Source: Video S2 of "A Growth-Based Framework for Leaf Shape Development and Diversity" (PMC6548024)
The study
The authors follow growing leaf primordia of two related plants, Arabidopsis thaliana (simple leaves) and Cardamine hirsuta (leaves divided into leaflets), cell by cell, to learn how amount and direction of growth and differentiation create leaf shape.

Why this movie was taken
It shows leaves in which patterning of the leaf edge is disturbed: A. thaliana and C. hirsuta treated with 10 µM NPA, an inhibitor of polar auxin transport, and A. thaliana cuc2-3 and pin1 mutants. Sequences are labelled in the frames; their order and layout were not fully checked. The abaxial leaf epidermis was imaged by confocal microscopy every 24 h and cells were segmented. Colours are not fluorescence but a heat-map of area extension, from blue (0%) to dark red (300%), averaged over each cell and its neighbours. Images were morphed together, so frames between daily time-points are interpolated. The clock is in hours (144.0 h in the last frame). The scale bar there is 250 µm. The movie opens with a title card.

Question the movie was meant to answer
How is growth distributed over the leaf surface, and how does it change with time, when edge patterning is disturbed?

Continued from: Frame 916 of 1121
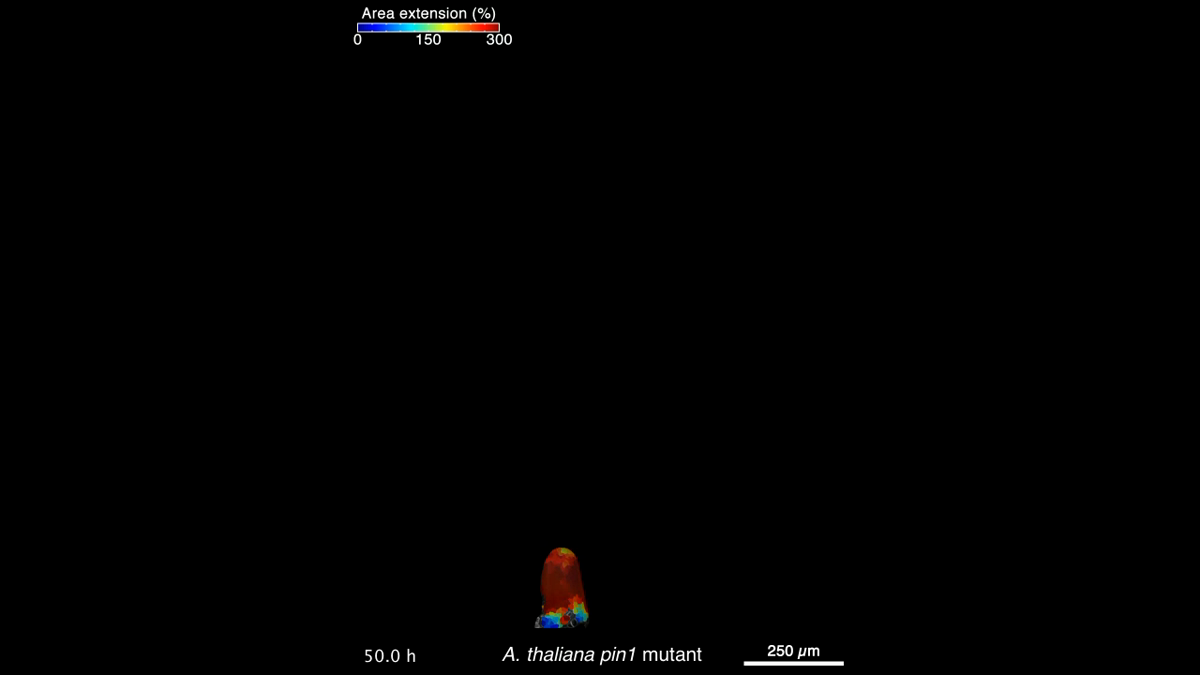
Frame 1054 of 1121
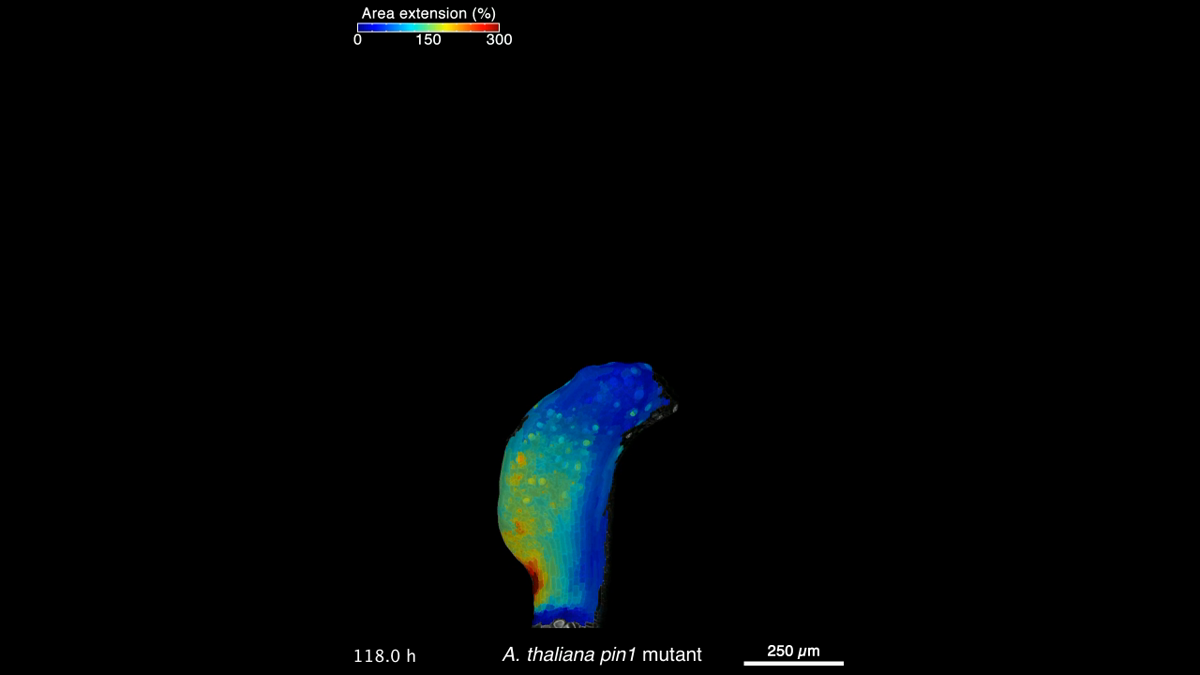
The pin1 epidermis now runs the same tip-to-base slowing seen in cuc2-3 and under NPA, so this programme does not depend on PIN1 alone. By 72 h the distal half has dropped to roughly 100–200%, leaving a band at 300% or more across the full width above the slow base. By 96 h that band is gone: the midrib side falls below about 80%, while the flank holds near 150–220%. The earlier lack of a slow midrib was therefore probably a matter of stage.

By 118 h the tip has slowed to about 40–50%, and a focus near 300% sits in the concave junction between blade and petiole, probably extending the blade base. The visible margin bulges smoothly without teeth, at a leaf height of about 670 µm, which ties its smoothness more specifically to PIN1-dependent patterning. Scattered round fast cells appear distally first, then farther down, again suggesting a stomatal lineage maturing tipward first. The bend fits faster flank growth, but the ragged distal edge leaves posture possible.

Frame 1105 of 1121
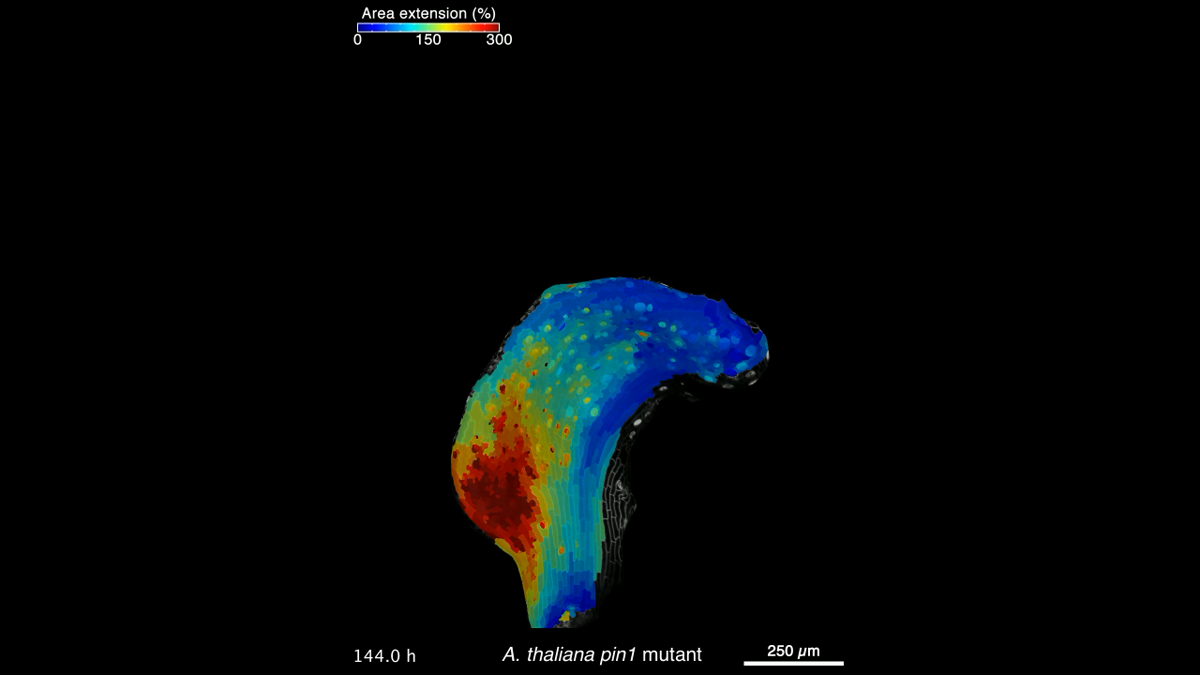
The pin1 leaf still has a vigorous growth zone, now a broad domain at or above 300% filling the proximal blade flank, while the tip expands only about 50–60% per day. At 118–127 h the peak sat in the blade-petiole junction, which eases to about 200–250% as the blade domain replaces it after 131 h. The new domain brightens in the lower blade while the junction focus is still visible beneath it, and its cells trace back to blade epidermis that had expanded by only about 155–210% the day before. Blade cells have therefore probably re-accelerated, rather than fast junction cells having been carried upward. This late surge exceeds the basal growth ending NPA-treated Arabidopsis and cuc2-3, perhaps because this smaller leaf is developmentally younger.

The result is one broad bulge rather than spaced teeth, although a slight angular shoulder farther up, partly bordered by unmapped cells, makes smoothness there less certain. The leaf reaches about 880 µm in height, more along its bend. Long midrib and petiole cell files rise to roughly 80–130%, as under the other disturbances. The stronger bend fits unequal flank growth, but unmapped cells coming into view leave posture possible.

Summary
Leaf epidermal cells share walls, so leaf shape follows from where, how fast and for how long they expand. In wild type, other work shows that PIN1 and CUC2 divide edge growth into spaced outgrowths (PMC4949643). With that pattern disturbed, all four leaves grew from primordia of about 70–100 µm at 0 h to roughly 0.9–1.4 mm at 144 h.

Early growth was fast in the distal or middle primordium. The base was slow in the NPA-treated leaves and pin1, but in cuc2-3 it began near 150%, with only the stipule-like lobe slow. NPA-treated Arabidopsis tripled its area daily over the first 48 h, whereas NPA-treated Cardamine grew most over 96–120 h. In cuc2-3 a fast focus formed at the blade base by 44 h. The pin1 blade expanded by 300% or more over 24–48 h, and its distal half slowed by 72 h.

Slowing then spread from the tip and midrib, probably as cells differentiated, to roughly 50–70% per day in the distal quarter. By 144 h the fastest expansion lay in the proximal blade flank, extending along the petiole edge in Cardamine. Visible margins formed broad bulges rather than teeth or leaflets.

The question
The movie answers this well for the visible surface. Without normal edge patterning, growth is still graded: it is broad and largely distal or mid-blade at first, then retreats to the proximal flank while tip and midrib slow. Frames 295–433 show this under NPA, 544–787 in cuc2-3 and 916–1105 in pin1. The study's companion recording of untreated leaves shows the same slowing toward the base in Arabidopsis, but there a basal focus becomes a tooth by about 72 h, and two leaflet bumps stand out in Cardamine by 96 h. What is lost is thus the division of the edge into separate foci, not the broad gradient. Tip-to-base slowing does not require full CUC2 function, PIN1 alone or normal NPA-sensitive transport, although timing varies and local growth can recover.

Limits remain. There is one leaf per condition, often partly viewed, and stages are not matched to the untreated leaves. Each daily map reports the preceding day (the 0 h map previews the first) and maps are blended in between, so changes can lag by up to a day. Area extension reveals neither direction nor division. How completely 10 µM NPA blocks transport is not shown; at 1 µM serrations are delayed but not abolished (PMC4949643).

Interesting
1. Scattered round cells outpace their slowing neighbours, first distally and then farther down (frames 433, 718, 1105), and the untreated leaves show them too. They are probably stomatal-lineage cells that mature later than pavement cells. I am fairly confident of the identity, less so of the rates, because values are averaged with neighbours. Unaveraged maps with SPCH, MUTE and FAMA reporters would test it.

2. Growth dipped and recovered. NPA-treated Arabidopsis gained 71% in visible area over 72–96 h, then about 118% in each of the next two days. The dip was slighter in cuc2-3 (85% then 91%) and came a day later in pin1 (86% over 96–120 h, then 97%). Untreated Arabidopsis in the companion recording did not dip at 72–96 h. A developmental transition or culture conditions could cause this; my confidence is low. Staggering the starting ages would show whether the dip follows leaf age or time in culture.

3. The pin1 proximal blade surged to 300% or more over 120–144 h, exceeding the final basal growth of NPA-treated Arabidopsis and cuc2-3. Its cells had expanded by only about 155–210% the day before, so blade tissue probably re-accelerated. The leaf may be younger, or altered auxin distribution may prolong growth. The surge is clear, its cause uncertain. Replicates aligned by size, with auxin-response and cell-cycle reporters, would help separate these explanations.

